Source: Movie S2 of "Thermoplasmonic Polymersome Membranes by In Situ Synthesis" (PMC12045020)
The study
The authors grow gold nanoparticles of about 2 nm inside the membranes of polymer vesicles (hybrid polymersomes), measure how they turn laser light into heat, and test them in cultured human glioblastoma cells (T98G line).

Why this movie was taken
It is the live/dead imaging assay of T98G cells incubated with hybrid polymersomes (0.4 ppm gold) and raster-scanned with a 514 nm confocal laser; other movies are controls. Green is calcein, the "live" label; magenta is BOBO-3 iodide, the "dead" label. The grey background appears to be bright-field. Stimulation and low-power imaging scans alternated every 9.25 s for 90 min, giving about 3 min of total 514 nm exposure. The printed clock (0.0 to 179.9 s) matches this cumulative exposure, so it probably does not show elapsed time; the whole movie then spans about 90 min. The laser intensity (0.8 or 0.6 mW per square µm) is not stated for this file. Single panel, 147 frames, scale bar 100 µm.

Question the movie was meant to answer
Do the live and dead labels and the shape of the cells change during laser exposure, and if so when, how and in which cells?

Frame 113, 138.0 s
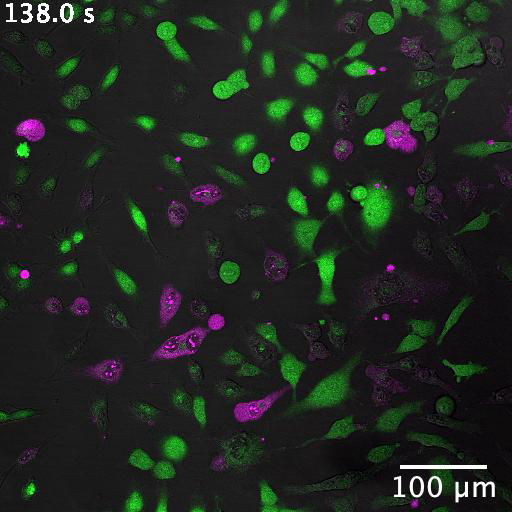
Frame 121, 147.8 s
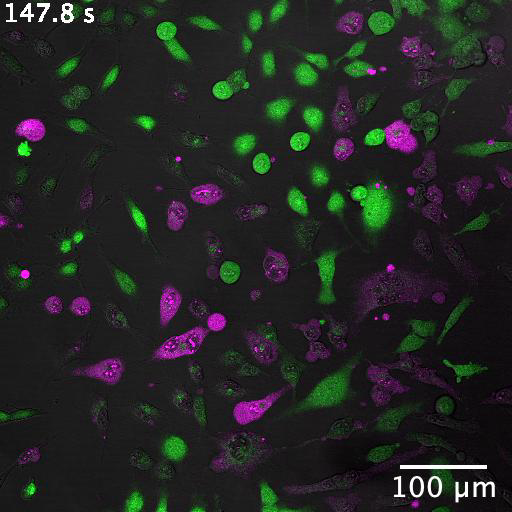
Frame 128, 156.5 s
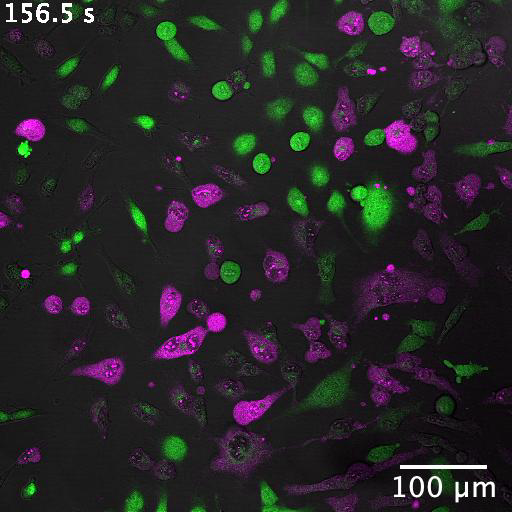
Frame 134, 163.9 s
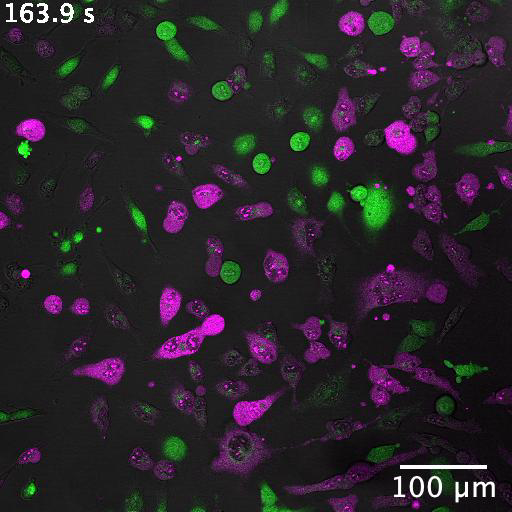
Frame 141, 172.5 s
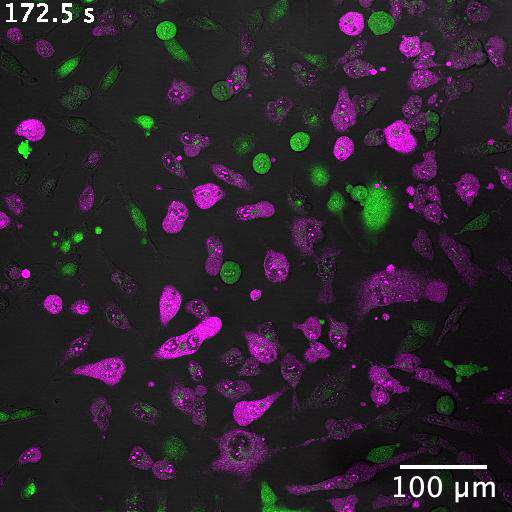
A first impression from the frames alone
A late-failing round cell carries a short transverse bar and may be held in mitosis. Seen: this cell stays round for the whole movie and keeps calcein while the cell it touches fills with BOBO-3. A short bright bar lies across its middle, clearest from about frame 117, and I see no division. Known: mitotic cells round up, stiffen their cortex, and show a metaphase plate as a bar in bright-field; metaphase is normally shorter than the probable 90 min of this movie. Inference: laser or heat stress may hold it in mitosis, and a mitotic cortex or altered vesicle trafficking may delay failure. The notes guessed at cell-cycle state but cited no structure for it. The bar could be bright-field texture or a scan artefact.

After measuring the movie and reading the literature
Cells caught mid-division fail late under laser heating
In one film where gold-loaded vesicles and a laser kill most cancer cells, four of four rounded cells that look caught in mid-division neither divided nor took up the dead dye by the end, while 77 of 103 other cells took it up; whether heat holds them in division is untested.

What cannot be tested comes first. There is no DNA label, gold is not visible per cell, and the laser-without-gold movie has no clear metaphase cell. The cause of any mitotic stall, and of late failure, is therefore inference.

The flagged cell is round, keeps its live dye while its neighbour fills with dead dye, and carries a bar across its middle. The bar is faint in averages from about frame 30 and strong from frame 85, at a nearly fixed angle. Two other round cells (C, and E in a touching pair) carry sharp plates from the first frames, diagonal and vertical, and a fourth (B) has a less regular bar. The plates point different ways and turn slowly, so scan lines cannot make them. In E the green dye dips at the plate. With the round outline, this is what metaphase looks like.

None of these four cells divides before the end, about 90 minutes on the inferred 37 s spacing. In the laser-off movie with the same vesicles, two of four round cells divide, one after roughly 42 minutes and one after roughly 75. Zero of four against two of four does not establish a difference, and mitosis is slow even with the laser off. Blue light by itself prolongs mitosis, and heat shock makes cells accumulate in prometaphase (abstract). A stall is plausible, of a known kind, and not shown to come from the gold.

Late failure is better supported, within this field. By frame 147, 0 of 4 barred cells had taken up dead dye against 77 of 103 other cells, and calcein loss came later. A roundness score from the first ten frames only gave a top five with no dead dye. Several results limit this. The barred cells were chosen by eye. E had lost nearly all its calcein and A and B about half by the end. B ranks only eleventh on the blind score, and three of its first twelve objects do take up dead dye. Four round cells without a clear plate lasted as well, so roundness or height relative to focus may matter as much as mitosis; yet four of six small paired round cells lost their dye. The attractive reason, that mitotic cells stop endocytosis and so load fewer vesicles in the 15-minute incubation, is untested.

The paper does not discuss mitosis; it attributes variation to uneven uptake. Figures 4E and S19C show round green survivors without comment; Figure S18 shows a round cell that lost its dye. A DNA label, gold per cell, and a laser-only field containing metaphase cells would decide it.

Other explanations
(1) Texture, compression or scan noise: about 5% for A, less for C and E; angles differ and turn. (2) Light alone (488/405/514 nm) prolongs mitosis without gold: about 35%. For: PMC10620154; S3 mitoses take about 42 and 75 min even with 514 nm off; S4's rounded cell never divides. Against: nothing here; S4 cannot test it. (3) No stall, only slow T98G mitoses: about 30%. For: 2/4 round cells in S3 also do not divide, and one that does needs about 75 min. Against: C and E at metaphase throughout. (4) Roundness or geometry, not mitosis, predicts late failure (height against laser focus, small contact area, thicker calcein column): about 40%. For: D, F, G, H without a clear plate also show 0/4 BOBO+. Against: small round paired cells fail in 4 of 6. (5) Stiff mitotic cortex resists blebbing: about 15%; untested. (6) Field position: possible for G (dim corner); A-C lie among cells that die. The rivals for stall (2,3) and for survival (4,5) are separate questions and do not sum.

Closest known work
Nearest opened: PMC10620154 (passages): strong 488 nm light prolongs mitosis and delays chromosome alignment in RPE1 cells. Same: mitosis prolonged by imaging light. Differs: no gold, no heating, no killing; the delay is mainly before alignment, whereas C and E are already aligned. PMC3924242 (passages): clathrin endocytosis shut down in early mitosis in HeLa; supplies the low-load idea, no nanoparticles. Abstract only: PMC7216065, cells reaching mitosis within 3 h after heat shock accumulate in prometaphase; PMC12738901, light dose alters mitotic timing; PMC5601673, endocytosis routes attenuated in mitosis. Left as new: 4 metaphase-like cells failing later than most neighbours during plasmonic killing. Photothermal searches returned nothing on this, but cover only titles and abstracts of open papers.

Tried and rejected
First crops of B-H used wrong coordinates and were redone (replaced by). A dark-halo score failed to rank round cells and was replaced by a complete-rim score. Area by green threshold is unreliable where cells touch, so no swelling claim is made. Angle stability alone was rejected as proof of a plate, since an interphase control also scored stable. Movie S4 as a laser-only control for the stall: no clear plate-bearing cell. A T98G mitosis duration was searched without a usable value.

